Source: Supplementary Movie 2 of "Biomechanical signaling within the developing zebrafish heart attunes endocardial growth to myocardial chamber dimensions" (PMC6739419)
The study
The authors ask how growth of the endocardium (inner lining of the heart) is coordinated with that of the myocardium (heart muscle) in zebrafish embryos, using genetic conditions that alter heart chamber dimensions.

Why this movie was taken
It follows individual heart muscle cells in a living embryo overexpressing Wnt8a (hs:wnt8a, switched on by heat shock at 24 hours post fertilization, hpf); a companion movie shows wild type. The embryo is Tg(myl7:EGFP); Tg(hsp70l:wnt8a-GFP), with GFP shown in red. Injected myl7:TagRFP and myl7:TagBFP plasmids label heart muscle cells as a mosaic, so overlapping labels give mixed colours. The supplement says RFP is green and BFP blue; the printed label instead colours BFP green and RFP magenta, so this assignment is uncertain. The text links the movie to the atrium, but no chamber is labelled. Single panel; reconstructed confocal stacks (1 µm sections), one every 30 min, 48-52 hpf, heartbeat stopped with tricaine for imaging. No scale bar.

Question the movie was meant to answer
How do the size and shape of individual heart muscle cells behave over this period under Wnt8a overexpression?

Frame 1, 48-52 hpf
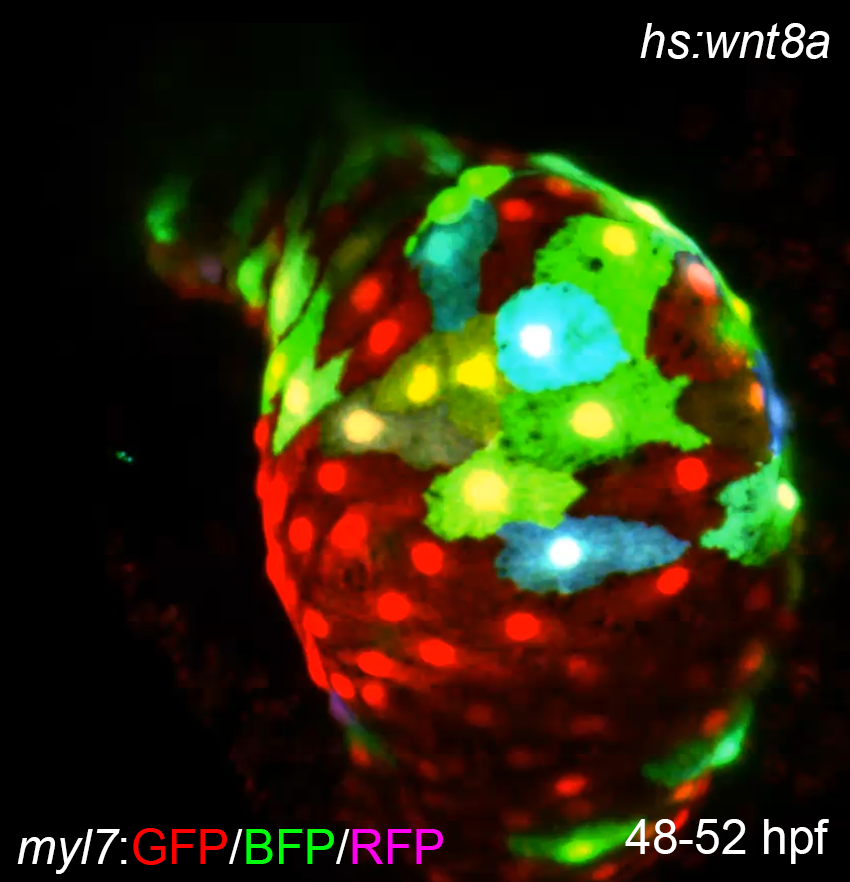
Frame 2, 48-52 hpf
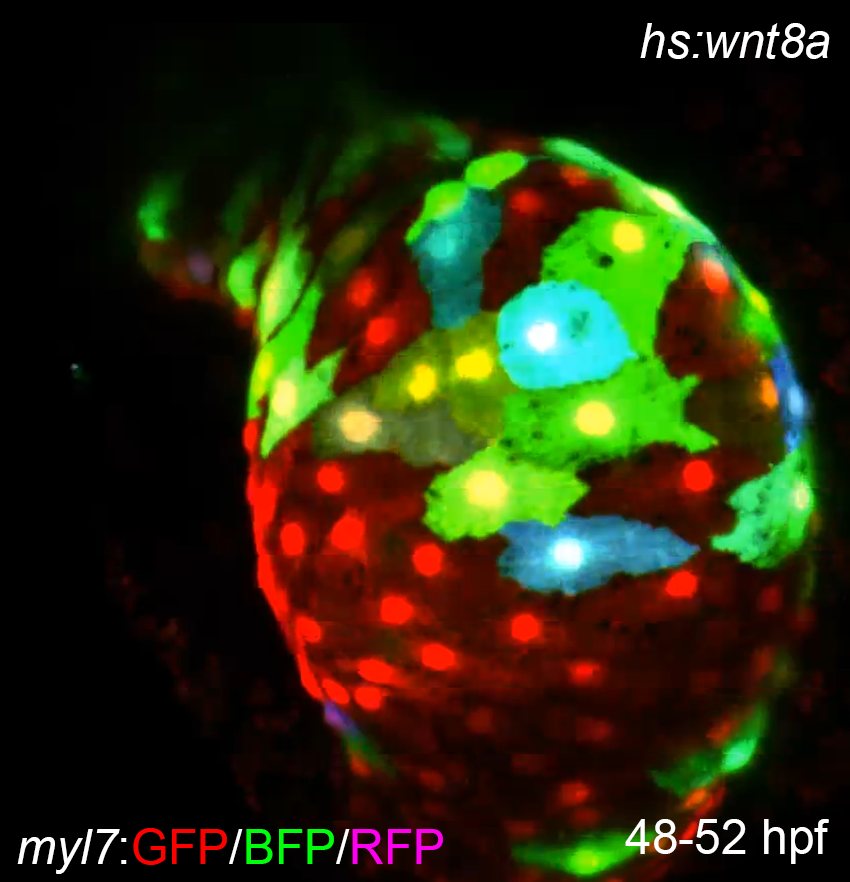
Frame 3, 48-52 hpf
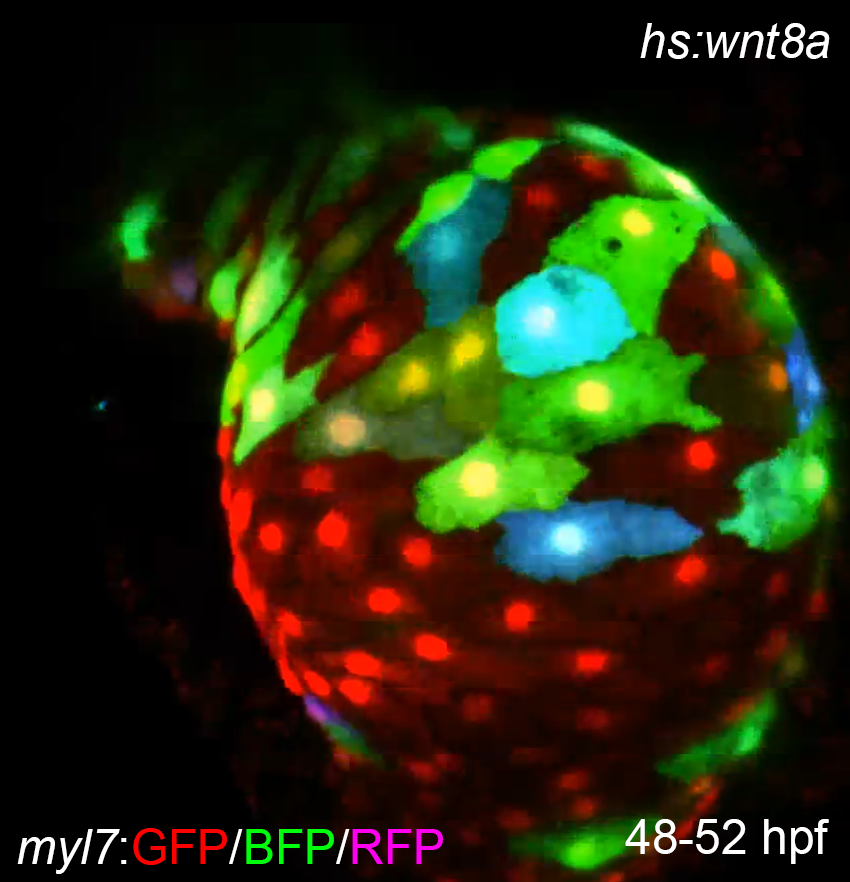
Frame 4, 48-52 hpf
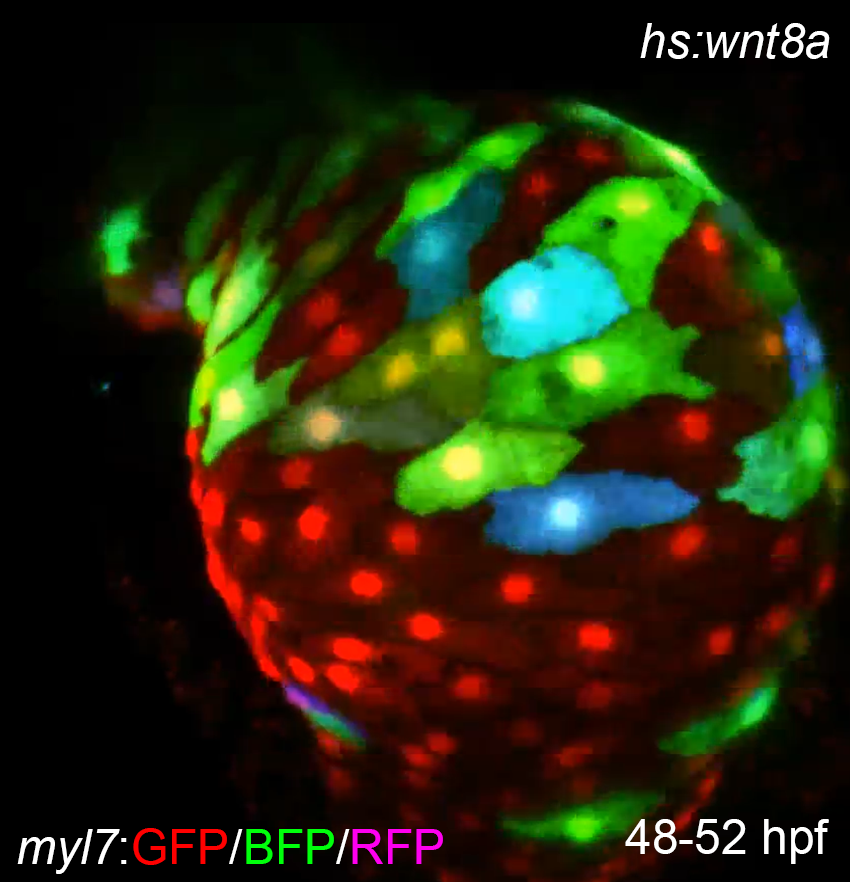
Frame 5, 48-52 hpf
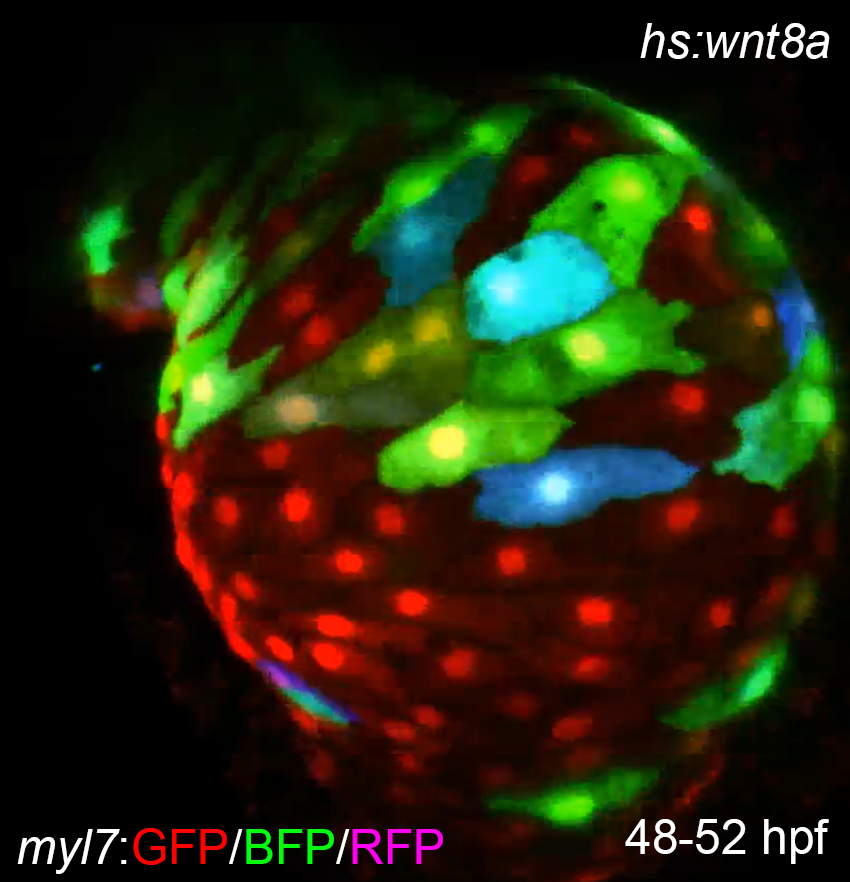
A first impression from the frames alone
A nuclear pair keeps its spacing while the surrounding wall stretches strongly. Seen: two adjacent nuclei with matching label stay almost equally far apart throughout (change within about 5% by eye). Over the same frames the spacing from the pair to the compact cell's nucleus grows by roughly 70%, and to the pale cell's nucleus by roughly 45%. Turning of the wall should also have spread the pair, because it lies between points that separate. Inference: the two nuclei may share one binucleate cell, or belong to recent sister cells joined by a stiff interface, so strain is pushed into their neighbours. The first frames hint at two cells of different brightness, which favours sisters. The notes describe uneven stretch but not this non-stretching element inside the stretched zone. The pair is short, so a pixel or two matters.

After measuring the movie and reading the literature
Two nuclei hold spacing while their cells lengthen
In one growing zebrafish atrium, one pair of neighbouring heart muscle nuclei stayed equally far apart for about four hours while nuclei on either side moved away, yet the outline of the two cells holding them lengthened about as much as nearby cells, so this is not a rigid patch of wall.

What is missing comes first: no depth, membrane marker, lineage or force data, and no second pair or heart. Everything below concerns 1 pair in 1 projected movie.

The wall belongs, by the paper's text, to an atrium swollen by Wnt8a overexpression, with enlarged muscle cells. The first reader saw two like-coloured nuclei keep their distance while flanking nuclei moved off. That is true. The pair measures 57 px in frame 1 and 58 px in frame 9, while the gap to the cyan cell's nucleus grows 1.7-fold and to the pale cell's 1.4-fold. Early frames are more saturated, but from frame 3 on the contrast remains: 1.00 against 1.35 and 1.19.

Is it unusual? Overall, 21 of 50 neighbour pairs changed by less than 10%. But most lie across the stretch. Among 12 pairs along the stretch axis this is the second lowest; ten of the others grew by 13% or more. Fits that leave out both flanking nuclei still predict 1.24-1.41, against 0.96-1.05 observed. So the still spacing is a real local departure, which counts against calling it ordinary.

The first reader took it for a non-stretching element. The outline of the two cells says otherwise. Its long axis grows x1.25, close to the cyan cell (x1.29) and above the blue cell (x1.14), and its area grows x1.39. The flank from the right nucleus to the cyan border doubles, 22 to 46 px, about half of the gain to the cyan nucleus. Much of the separation blamed on stretching neighbours therefore lies on the pair's own side. The gain at the left tip is smaller and unsteady.

Two cells are likelier than one binucleate cell, because a border and a brightness step are visible between the nuclei in frames 1-4; later the border cannot be followed, so each cell's own length is unmeasured. Sisterhood is not shown. A stiff strip at the shared border remains possible but untested. Projection may contribute, including the cyan cell uncovering its neighbour; a rough ellipsoid lift did not remove the still spacing.

The wild-type movie has no matching pair and could not be tracked. The paper uses inter-nuclear distance as a heart-averaged size measure and, in what was read, follows no pairs; the image of Supplementary Fig. 3 could not be opened. Uneven strain between nucleus and cytoplasm is known in cultured epithelia. What is left is one in vivo example where nuclear spacing missed cell lengthening.

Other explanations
1. Stiff or contractile strip around the shared border between sister cells. For: spacing below every affine prediction, with or without the flanking nuclei. Against: the joint outline lengthens about as much as neighbours, so at most the strip between the nuclei fails to stretch; chosen after the fact; no force measured. About 15%.
2. Projection: depth, curvature, or the cyan cell uncovering R's cell as the wall turns. For: R's flank next to cyan doubles and pair area grows more (x1.39) than cyan or blue (x1.19, x1.21). Against: the rough lift leaves 59-60 px; the pair keeps about the same place on the face. About 14% as main cause; it may also inflate the measured lengthening.
3. One binucleate cell. For: matching label, border contrast fades. Against: border and unequal brightness in frames 1-4. About 8%.
4. Tracking or saturation artefact. Against: holds at two scales and from frame 3. About 3%.

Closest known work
Nearest: PMC12308074 (passages opened): in stretched epithelial monolayers nuclear strain is about half and cytoplasmic strain about twice cell strain, with wide cell-to-cell variation. Same: strain is shared unevenly inside a cell. Differs: culture, applied stretch, strain of a nucleus rather than spacing of two. Left as new: one in vivo example in which two cells' nuclear spacing stays fixed while their joint outline lengthens.
PMC6739419 (source, passages opened): same wall and inter-nuclear measure, heart averages only.
PMC11408654 (passages opened): a subset of zebrafish atrial cardiomyocytes elongates from 76 hpf. Differs: later stage, no Wnt8a, no nuclear pairs in passages read.
PMC5986786 (passages opened): cardiomyocyte neighbour exchange 26-54 hpf; relevant to non-uniform movement.
PMC8354640 (passages opened): chamber rotation from tracked cardiomyocytes; relevant to projection.

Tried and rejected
Artefact of tracking: holds at two scales and from frame 3. Artefact of fitting to the two fast flanking nuclei: rejected, the shortfall remains without them. 'Constant spacing is ordinary': only partly true; 21 of 50 pairs overall, but along the stretch axis L-R is second lowest of 12. Non-stretching cells: rejected for the joint outline. Segmentation failures: a check leaked in frames 1-2 and gave no cyan outline there; a check leaked in frame 3 and into the pale cell late; in a check the lime outline failed and the pale outline leaked in frames 4-7, so neither is used. A check's x1.35 starts from frame 3, where the left tip reads short, so x1.25 is preferred. Wild type: tracking gave implausible ratios 0.48-2.03, and a strict run kept 11 mostly marginal nuclei; both discarded. Searches gave no direct match.

